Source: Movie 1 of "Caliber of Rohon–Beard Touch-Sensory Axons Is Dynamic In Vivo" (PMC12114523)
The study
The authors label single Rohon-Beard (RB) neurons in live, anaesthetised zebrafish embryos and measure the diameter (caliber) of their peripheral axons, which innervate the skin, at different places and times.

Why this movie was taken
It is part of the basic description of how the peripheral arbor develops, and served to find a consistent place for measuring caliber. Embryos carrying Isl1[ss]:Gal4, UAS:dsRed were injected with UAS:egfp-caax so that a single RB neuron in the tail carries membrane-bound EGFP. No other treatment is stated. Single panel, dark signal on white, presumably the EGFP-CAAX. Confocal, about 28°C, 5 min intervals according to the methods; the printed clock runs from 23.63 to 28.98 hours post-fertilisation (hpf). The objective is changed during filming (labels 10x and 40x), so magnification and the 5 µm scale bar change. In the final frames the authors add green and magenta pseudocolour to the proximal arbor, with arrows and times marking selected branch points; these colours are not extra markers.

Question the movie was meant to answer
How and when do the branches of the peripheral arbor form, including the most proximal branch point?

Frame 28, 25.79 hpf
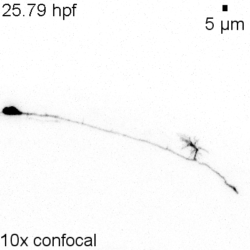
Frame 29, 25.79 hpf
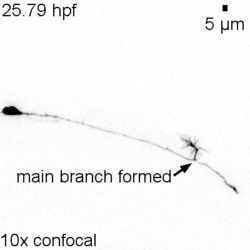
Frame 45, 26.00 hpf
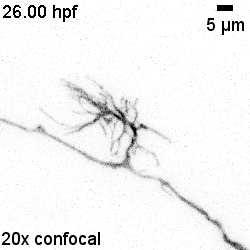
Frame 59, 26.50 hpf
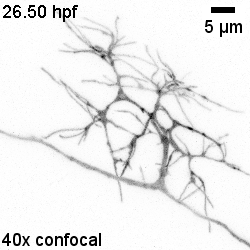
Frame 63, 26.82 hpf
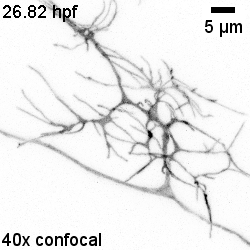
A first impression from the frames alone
The pioneer tip is abandoned and retracts as its side branch becomes the arbor. Seen: the parent tip stalls once the interstitial branch consolidates, thickens into a bulb by 26.40, and its end comes back into view at 28.66-28.98 within about 17 then 14 µm of the branch point, with a terminal bulb. The branch meanwhile builds the whole visible arbor. Known: sibling branches can compete for transported material. Inference: growth dominance passed from tip to side branch, so the apparent main axon is partly a replacement. The middle of the retraction was out of view and cause is untested.

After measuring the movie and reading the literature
A touch neuron's leading axon withdraws after branching
In the one zebrafish touch neuron filmed, the long axon that led the way slowed when a side branch appeared and then shrank back by roughly 50 µm while that branch built the visible skin arbor; the shrinking part is probably, though not shown to be, the neuron's tailward axon in the spinal cord.

What this movie cannot test comes first: which axon the parent is (no spinal-cord marker or z data) and why it withdraws (no perturbation). Everything below rests on 1 of 1 cell.

A Rohon-Beard (RB) neuron sends axons up and down the spinal cord and one branched axon into the skin. Here a single long axon grows towards the tail tip, a side branch appears behind its end, and that branch becomes a dense arbor.

The observation holds. The bright parent tip advanced at about 32 µm/h until about 24.9 hpf, then hovered between about 59 and 63 µm beyond the branch point until 25.47 hpf; the branch appears at 24.75-24.91 hpf. The tip then falls back. Its faint end goes from about 68 to 56 µm by 25.79 hpf, and a bulb lies at about 37 µm by 26.4 hpf. The reader thought the middle of the retraction out of view, but Fig. 1C has a wider field and shows the end about 25 µm away at 28.25 hpf. The movie then gives about 17.7 µm at 28.66 and 14.5 µm at the end. The 10x-20x scale was checked and the proximal shaft did not dim, while branch signal rose sixfold and distal-parent signal fell by over a third. Magnification, bleaching and cropping do not explain the shortening.

The interpretation needs changing. In 60% of trunk RB neurons studied earlier the peripheral axon arises as a branch of a central axon, and the authors' legend has the main branch growing out of the spinal cord. The parent is dimmer than the arbor, whose branches cross it without visible reaction. I infer that the parent is the descending central axon and the side branch the peripheral axon. Against this, widths show no depth difference and the growth rate is below the fast central rate, the exit about 190 µm from the soma is unusual, and trunk central axons are said not to retract.

Two causes fit equally well: the branch draws growth away from the parent tip, or the tip stalls near the end of the cord by itself. Withdrawal began at 10x and the rest of the cell thrives, so photodamage is less likely.

The source paper pictures the shortening in Fig. 1C without comment in the passages read. Removal of surplus RB neurites and branch competition are known. Ten searches found no account of RB descending-axon withdrawal (last). Three other movies cannot test it. I rate it a real, single-cell, new case of a known kind.

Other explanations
1. First reader's literal reading: the parent is a peripheral pioneer in the skin, replaced by its own branch (about 25%). For: equal width, growth rate nearer the peripheral value, turn at about 24.1-24.4 hpf, and central axons reported not to retract. Against: legend and Methods, RB anatomy, dim parent, crossings without visible repulsion although peripheral sister axons normally repel (PMC9596160).
2. Local stop at the caudal end of the cord or a repellent environment makes the parent tip stall, and branching is parallel or later (about 40% as cause). For: near-simultaneous slowing and branching; tail location. Against: no landmark to test it.
3. Photodamage or mounting (about 10% as cause). For: repeated imaging at rising magnification, swollen terminal. Against: slowing and the first withdrawal occur at 10x, before the change of objective; sister branches of the same cell grow vigorously; no fragmentation of the parent.
4. Artefact: magnification change, cropping, bleaching or tip leaving focus (about 5%). Against: 10x-20x ratio checked, shortening within each magnification, a distinct bulb moving inward, flat proximal signal, wider Fig. 1C panels agree. A thin thread beyond the bulb at another depth cannot be excluded; one is visible in frame 50.

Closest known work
Nearest, PMC3121664 (opened): live RB neurons. Same: peripheral axon arises as a collateral of a central axon; supernumerary peripheral neurites retract once one exits the cord; central axons grow faster when peripheral axons are blocked, with shared resources offered as one possible reason. Differs: trunk somites 3-14, imaging from 16-19 hpf; it states that central axons grow steadily 'without substantial pausing or retracting'. What is left as new: a long parent axon withdrawing after its collateral is established, in 1 tail cell.
PMC9596160 (opened): RB branching by bifurcation and interstitial branching; about 10-14% of wild-type branches retract; not about the parent tip.
PMC5397401 (opened): microtubule differences of RB central and peripheral axons; no parent withdrawal in the passages read.
PMC3240471 (opened): model abstract stating that rapid growth of one neurite branch is often accompanied by retraction of others; general, not RB.
PMC12114523 (source, opened): pictures it, does not describe it in the passages read.
Ten searches found no report of RB descending-axon retraction after peripheral outgrowth; they cover titles and abstracts of open papers only.

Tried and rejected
Width at half maximum as a sign that the parent lies deeper: no difference from the arbor, counts against my reading. Growth rate as a sign of a central axon: about 32 µm/h, not the phase III central value of 50.3. Movie 2 at high contrast for a second parent stump: only dim cell outlines and an unconnected process (a check washed out). Correlating 20x and 40x views for scale: weak (r 0.41), so bars were used. Measuring the 20x tip to its true end: cut by the crop, Fig. 1C used in its place.

